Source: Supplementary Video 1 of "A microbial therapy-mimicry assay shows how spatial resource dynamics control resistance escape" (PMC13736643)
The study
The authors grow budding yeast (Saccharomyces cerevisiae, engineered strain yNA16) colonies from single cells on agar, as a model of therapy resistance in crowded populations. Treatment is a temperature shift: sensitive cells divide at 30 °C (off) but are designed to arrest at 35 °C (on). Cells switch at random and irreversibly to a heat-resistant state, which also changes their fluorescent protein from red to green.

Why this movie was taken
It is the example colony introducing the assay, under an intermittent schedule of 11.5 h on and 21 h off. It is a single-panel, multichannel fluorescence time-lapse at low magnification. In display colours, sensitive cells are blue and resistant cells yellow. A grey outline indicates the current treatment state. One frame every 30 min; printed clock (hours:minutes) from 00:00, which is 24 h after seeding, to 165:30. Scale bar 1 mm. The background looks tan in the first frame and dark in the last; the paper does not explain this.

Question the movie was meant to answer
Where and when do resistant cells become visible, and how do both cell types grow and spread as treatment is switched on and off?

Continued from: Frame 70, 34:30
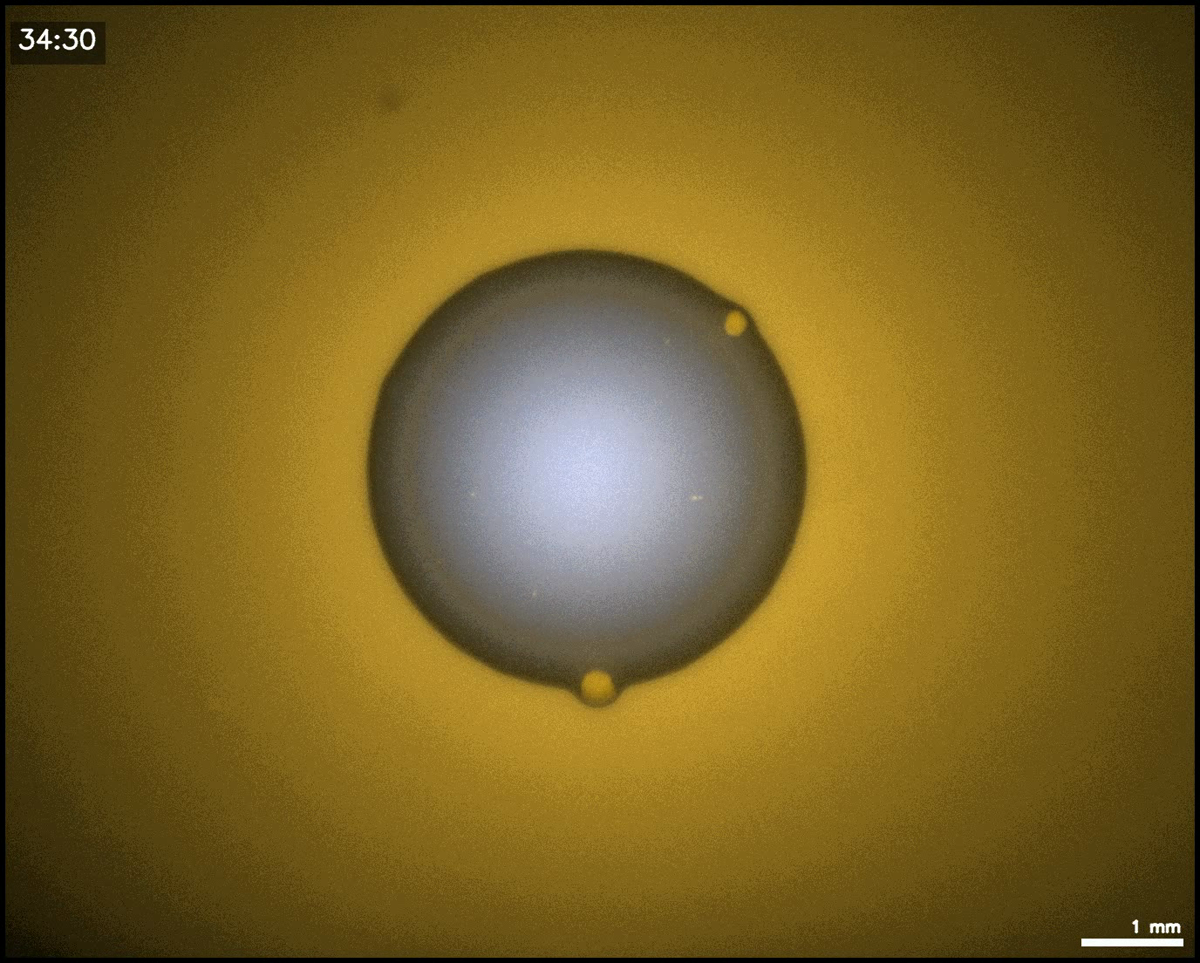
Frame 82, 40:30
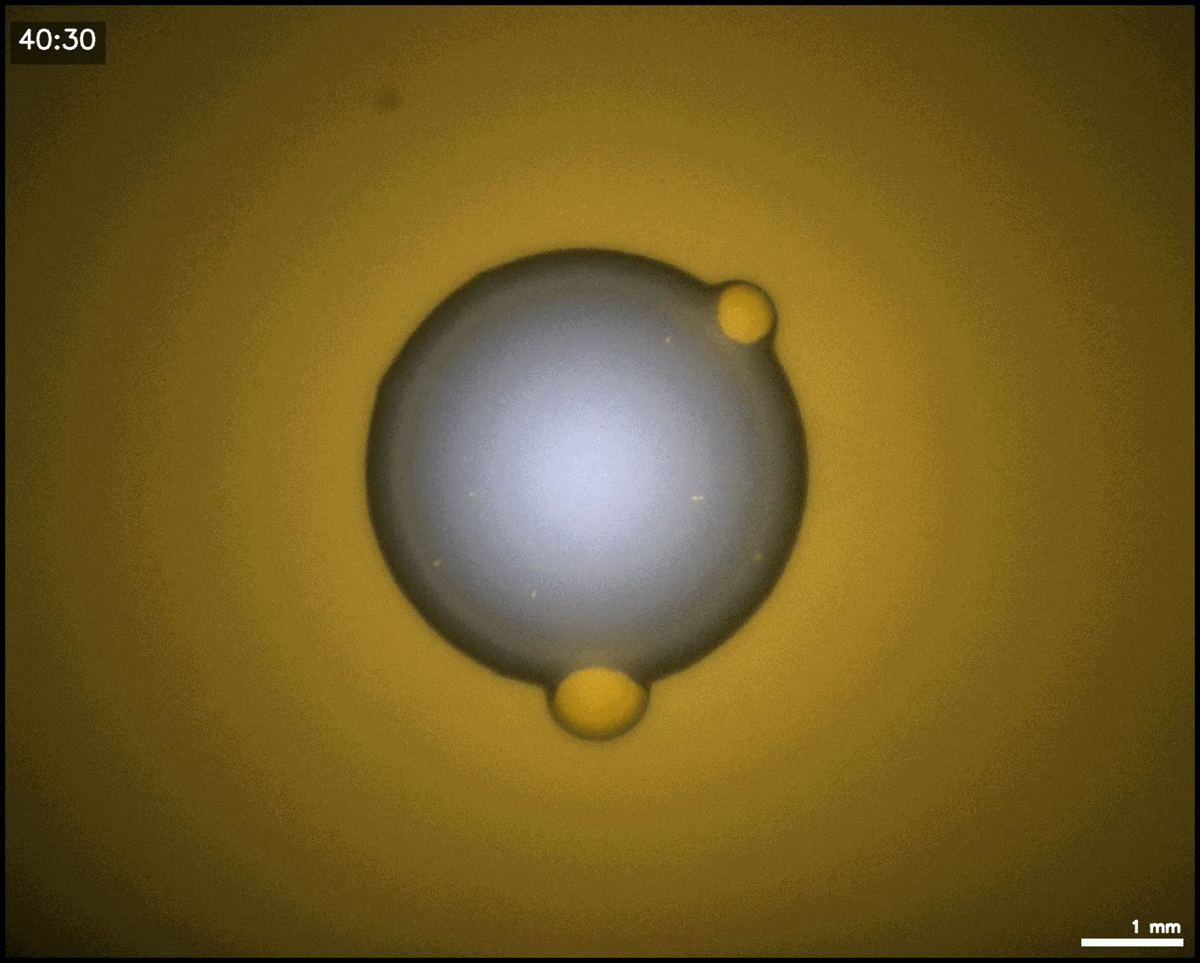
The sensitive cells still have not resumed spreading about 10 h after heating ended: away from the clones their edge gains at most about 25 µm in 6 h. This exceeds a brief restart lag; perhaps many cells were left unable to divide, or only slowly regain the blocked function.

The resistant clones use that time to take the open agar. The bump clone widens from about 0.3 to 0.9 mm and the second from about 0.2 to 0.55 mm, now breaching the rim. The bump front advances roughly 55 µm per hour, near the old sensitive rim speed; the second clone's front averages about 45, gathering pace once it reaches open agar. Their areas rise severalfold, but more slowly than before, as expected once growth concentrates in a rim. The bump clone's inner boundary barely moves, so it expands outward and sideways. Its thin dim margin persists as it enlarges, favouring young resistant cells over displaced sensitive ones.

Two new flecks appear about 0.3 and 0.45 mm behind the stalled edge, faintly from about 37:30 and clearly by 40:30, probably small resistant clones becoming bright enough to see; older interior flecks hardly grow.

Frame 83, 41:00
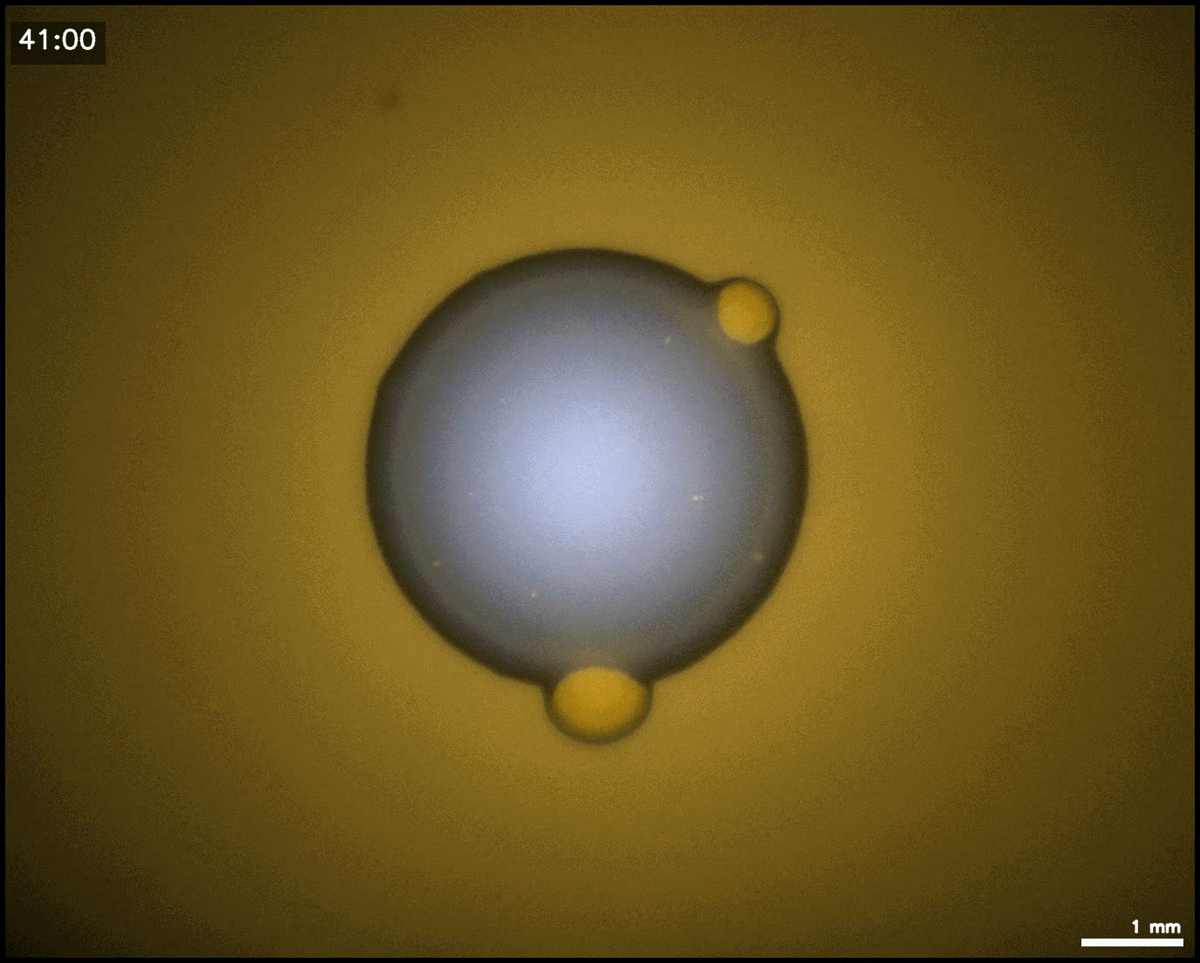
The resistant clones keep taking open agar while the sensitive cells stay stalled, now about 11 h after heating ended. The sensitive rim does not measurably move, whereas its old speed would have added about 35 µm. The bump clone's front advances roughly 30 µm and the second clone's about 25 µm. Both fit a pace near 55 µm per hour, though a half-hour step is near the measurement limit.

The bump clone also broadens by about 50 µm outside the rim while its inner boundary stays put. Its outer cells have free agar and probably fresh nutrients on three sides, but packed, non-dividing neighbours behind, so new buds spread outward and around the flanks. A soft resistant-channel glow just inside each clone is probably scattered light rather than invading cells.

The interior flecks do not measurably grow, though half an hour is too short to rule it out. Agar and colony dim together, so this is not lost fluorescent protein.

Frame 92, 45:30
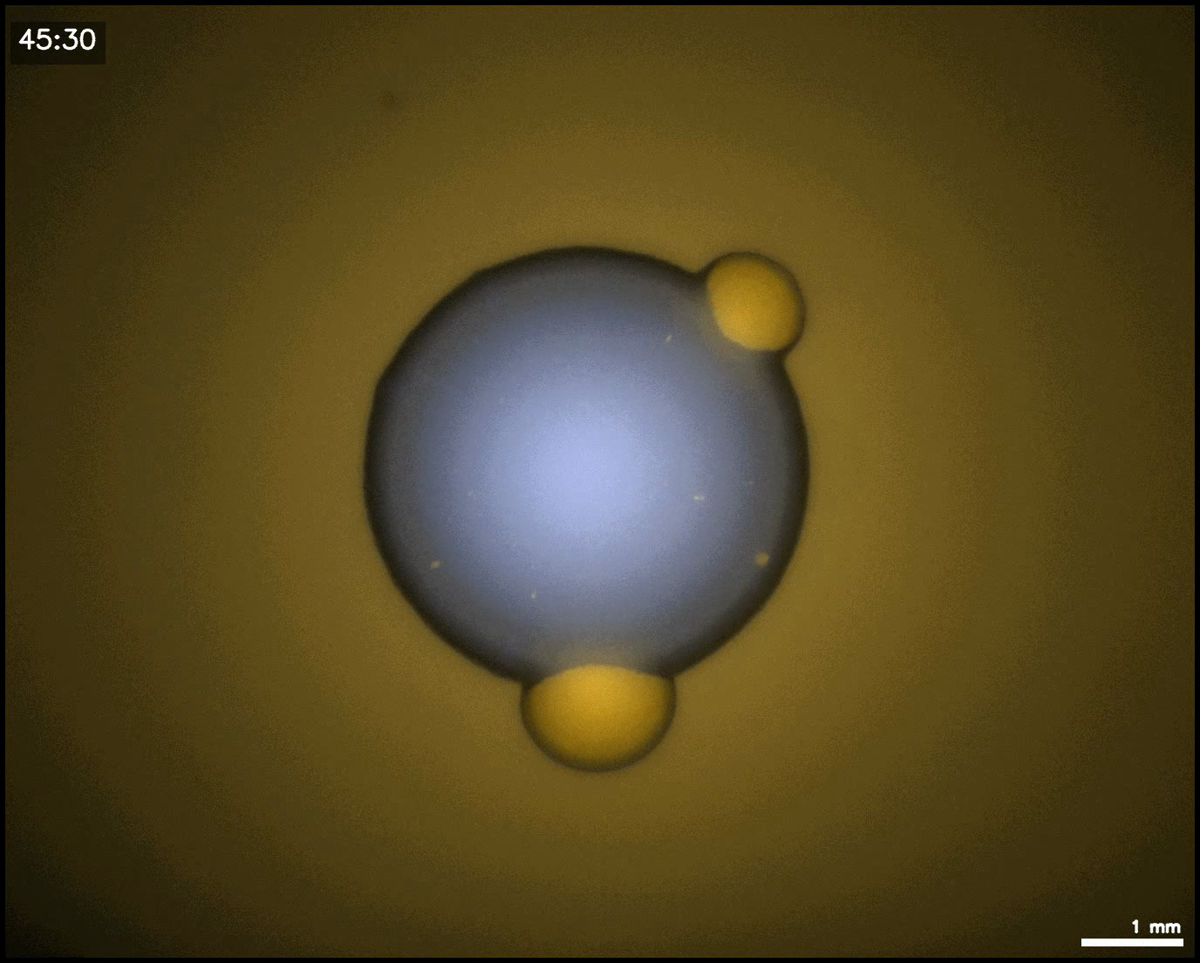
The two resistant rim clones keep expanding into open agar, and a third lineage has now begun to grow inside the stalled sensitive population. The fleck roughly 0.25 mm behind the flank edge enlarges progressively from about 42:30, reaching about 0.13 mm, perhaps shifting slightly outward. Another, about 0.45 mm in, brightens but barely widens, and deeper ones do not change. Resistance thus lets some enclosed cells expand, but less the deeper they lie. Distance from the edge probably decides this, through nutrient supply, the thickness of stalled cells to be displaced, or both.

The bump clone widens from about 1.05 to 1.5 mm and the second from about 0.65 to 0.95 mm. Their fronts advance roughly 60-65 µm per hour, a steady pace that fits a growing rim of fixed width. Both barely invade the colony, bulging outward and around its shoulders instead.

About 15 h after heating ended, the sensitive rim has gained at most 20 µm in this interval, so any recovery is too weak to drive spread.

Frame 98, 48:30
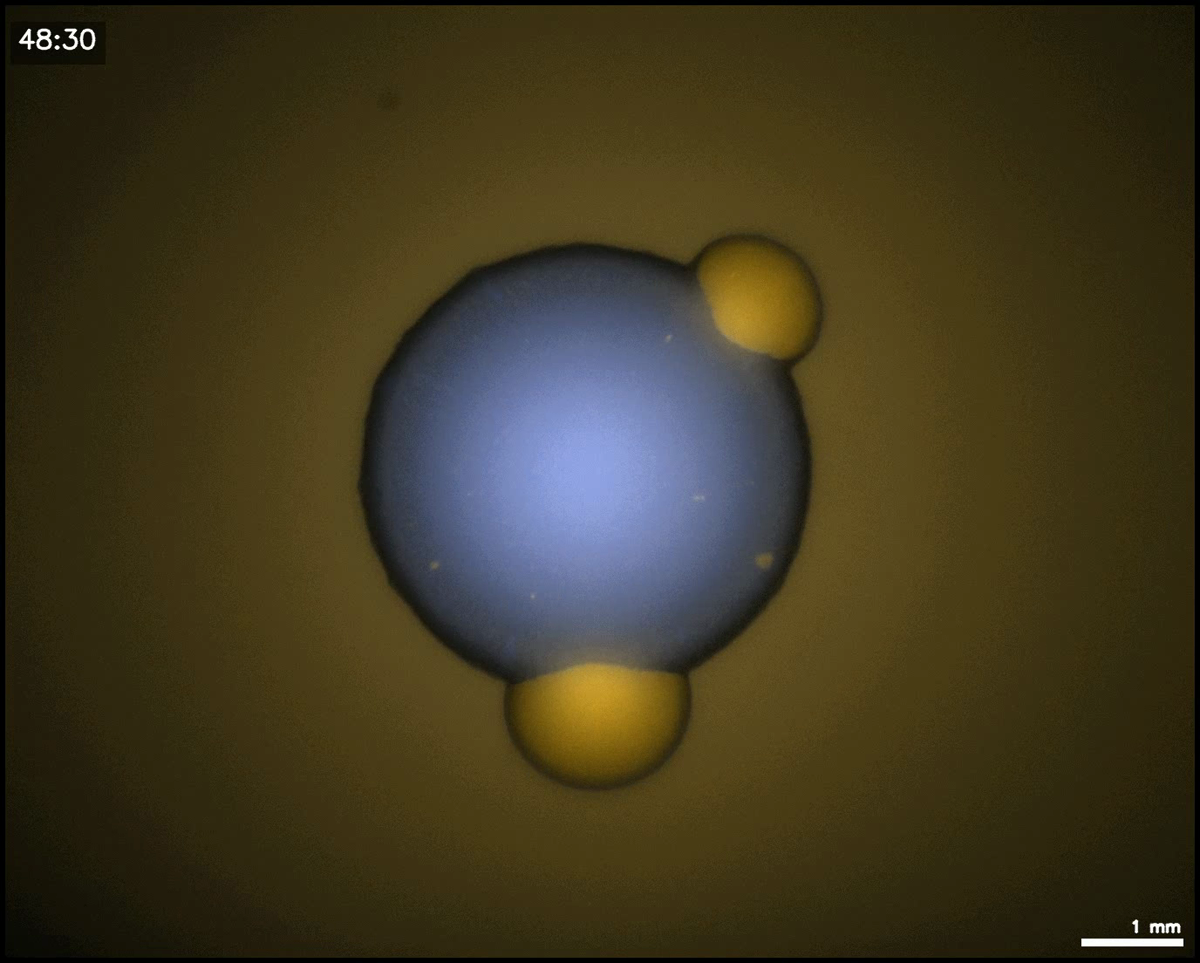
The sensitive population now shows its first hints of recovery, about 18 h after heating ended. Its rim gains roughly 25-50 µm on the flank farthest from both clones, and the formerly smooth outline turns slightly scalloped. Uneven bulging suggests that scattered rim cells or small families are dividing again while their neighbours remain stalled. Probably only some cells kept or regained the blocked function. The steps are small, so later frames must confirm this.

The resistant clones lose none of their lead. The bump clone widens from about 1.5 to 1.8 mm and the second from about 0.95 to 1.2 mm, with fronts still advancing roughly 55-65 µm per hour and inner boundaries nearly fixed.

The third lineage grows to about 0.17 mm and its centre shifts slightly outward, as if its cells push toward the thinner, better-fed margin. Deeper flecks stay unchanged. The sensitive signal looks purer mainly because the resistant-channel background dims, so it is not evidence of new protein.

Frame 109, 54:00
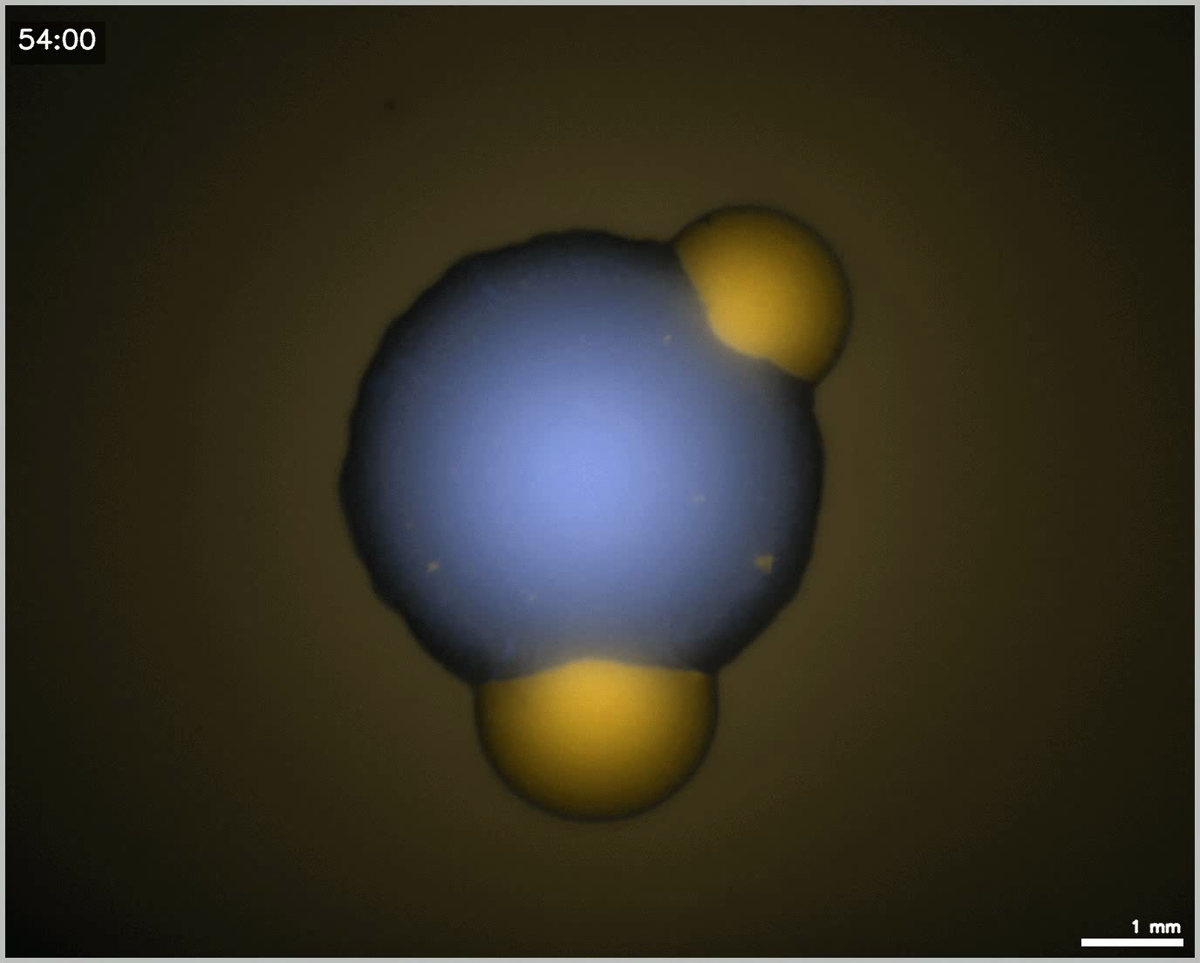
The sensitive cells have clearly recovered, but heat returns as they do: the outline is absent at 50:00 and present by 50:30. Away from the clones their rim gains about 130-200 µm, accelerating from about 15 µm per hour just before heating to 40-50 by 54:00. The restart was under way before the heat. In a companion colony given a single 14-h pulse, sensitive rims also restart about 18-20 h after heating ends, with no second heating, so heat is unlikely to be the trigger. Restarted cells probably keep spreading because arrest takes hours to set in, as in the first treatment. The outline stays scalloped and its dim margin broadens, consistent with uneven restart among rim cells and new growth whose fluorescent protein has not matured.

The resistant clones keep their pace through the switch, advancing roughly 50-55 µm per hour, as expected if heat does not block them. The bump clone widens from about 1.8 to 2.4 mm and the second from about 1.2 to 1.65 mm, taking still more of the perimeter.

The third lineage widens only modestly, by about a fifth, and hardly shifts outward while the rim moves away from it. Renewed sensitive growth ahead of it probably takes nutrients and deepens its confinement.

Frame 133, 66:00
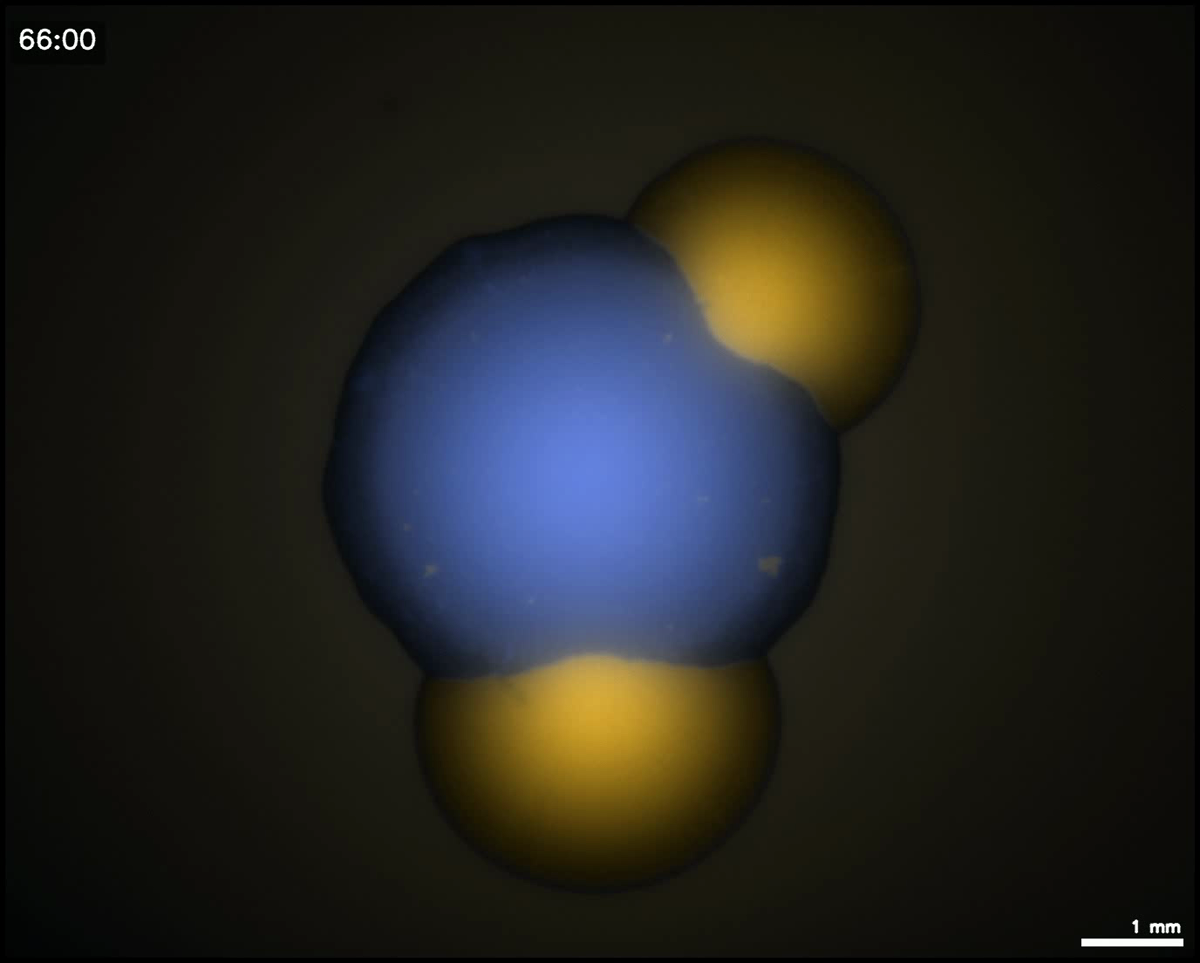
The second heat treatment has again stopped the sensitive cells, while the resistant clones advance without slowing. Away from the clones the sensitive rim gains about 150 µm, mostly by 58:00, and then almost stalls around 60:00, roughly 10 h after heating began. This repeats the slow arrest of the first cycle. The outline is gone by 64:00, but the rim does not restart by 66:00, in keeping with the earlier long recovery.

The fronts of both resistant clones advance roughly 55-60 µm per hour throughout. The bump clone widens from about 2.4 to 3.6 mm and the second from about 1.7 to 2.8 mm, so resistant cells now hold probably more than half of the colony's open edge. Both wrap around the sensitive shoulders, while their older inner boundaries hardly move. Signal is strongest near those boundaries, probably where each clone is thickest.

The third lineage enlarges little even though its neighbours have arrested again, which suggests that confinement and poor food, rather than heat, limit it.

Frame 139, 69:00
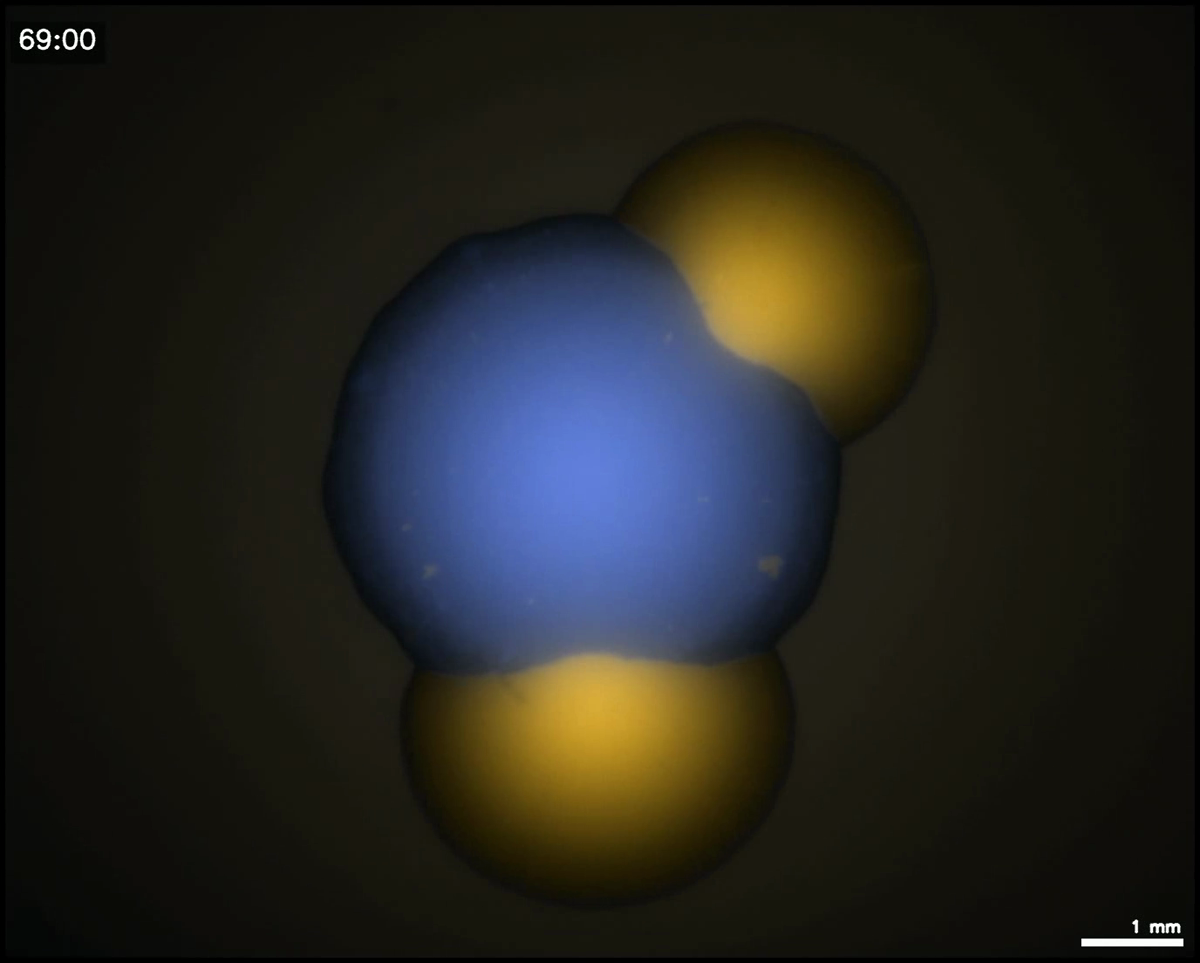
About 7 h after heat ended, the sensitive cells remain stalled, and each hour of that lag costs them edge. Their free rim moves at most about 20 µm in 3 h, where uninterrupted growth would have added some 200 µm. Cells probably must again rebuild the blocked function before dividing, much as after the first treatment, when recovery took about 18 h.

The resistant clones keep dividing at their margins: both fronts advance about 150 µm, or 50 µm per hour, slightly slower than before but within measurement error. Each front now bows out as more than a half circle, as if each clone were its own colony. Their flanks creep along the sensitive shoulders, covering roughly 0.1–0.15 mm of rim at each corner. Because yeast cannot crawl, sensitive cells cut off there have probably lost open agar for good, so fewer could lead a later recovery.

The inner boundaries do not measurably change, and the third lineage widens slightly at most, consistent with continued confinement.

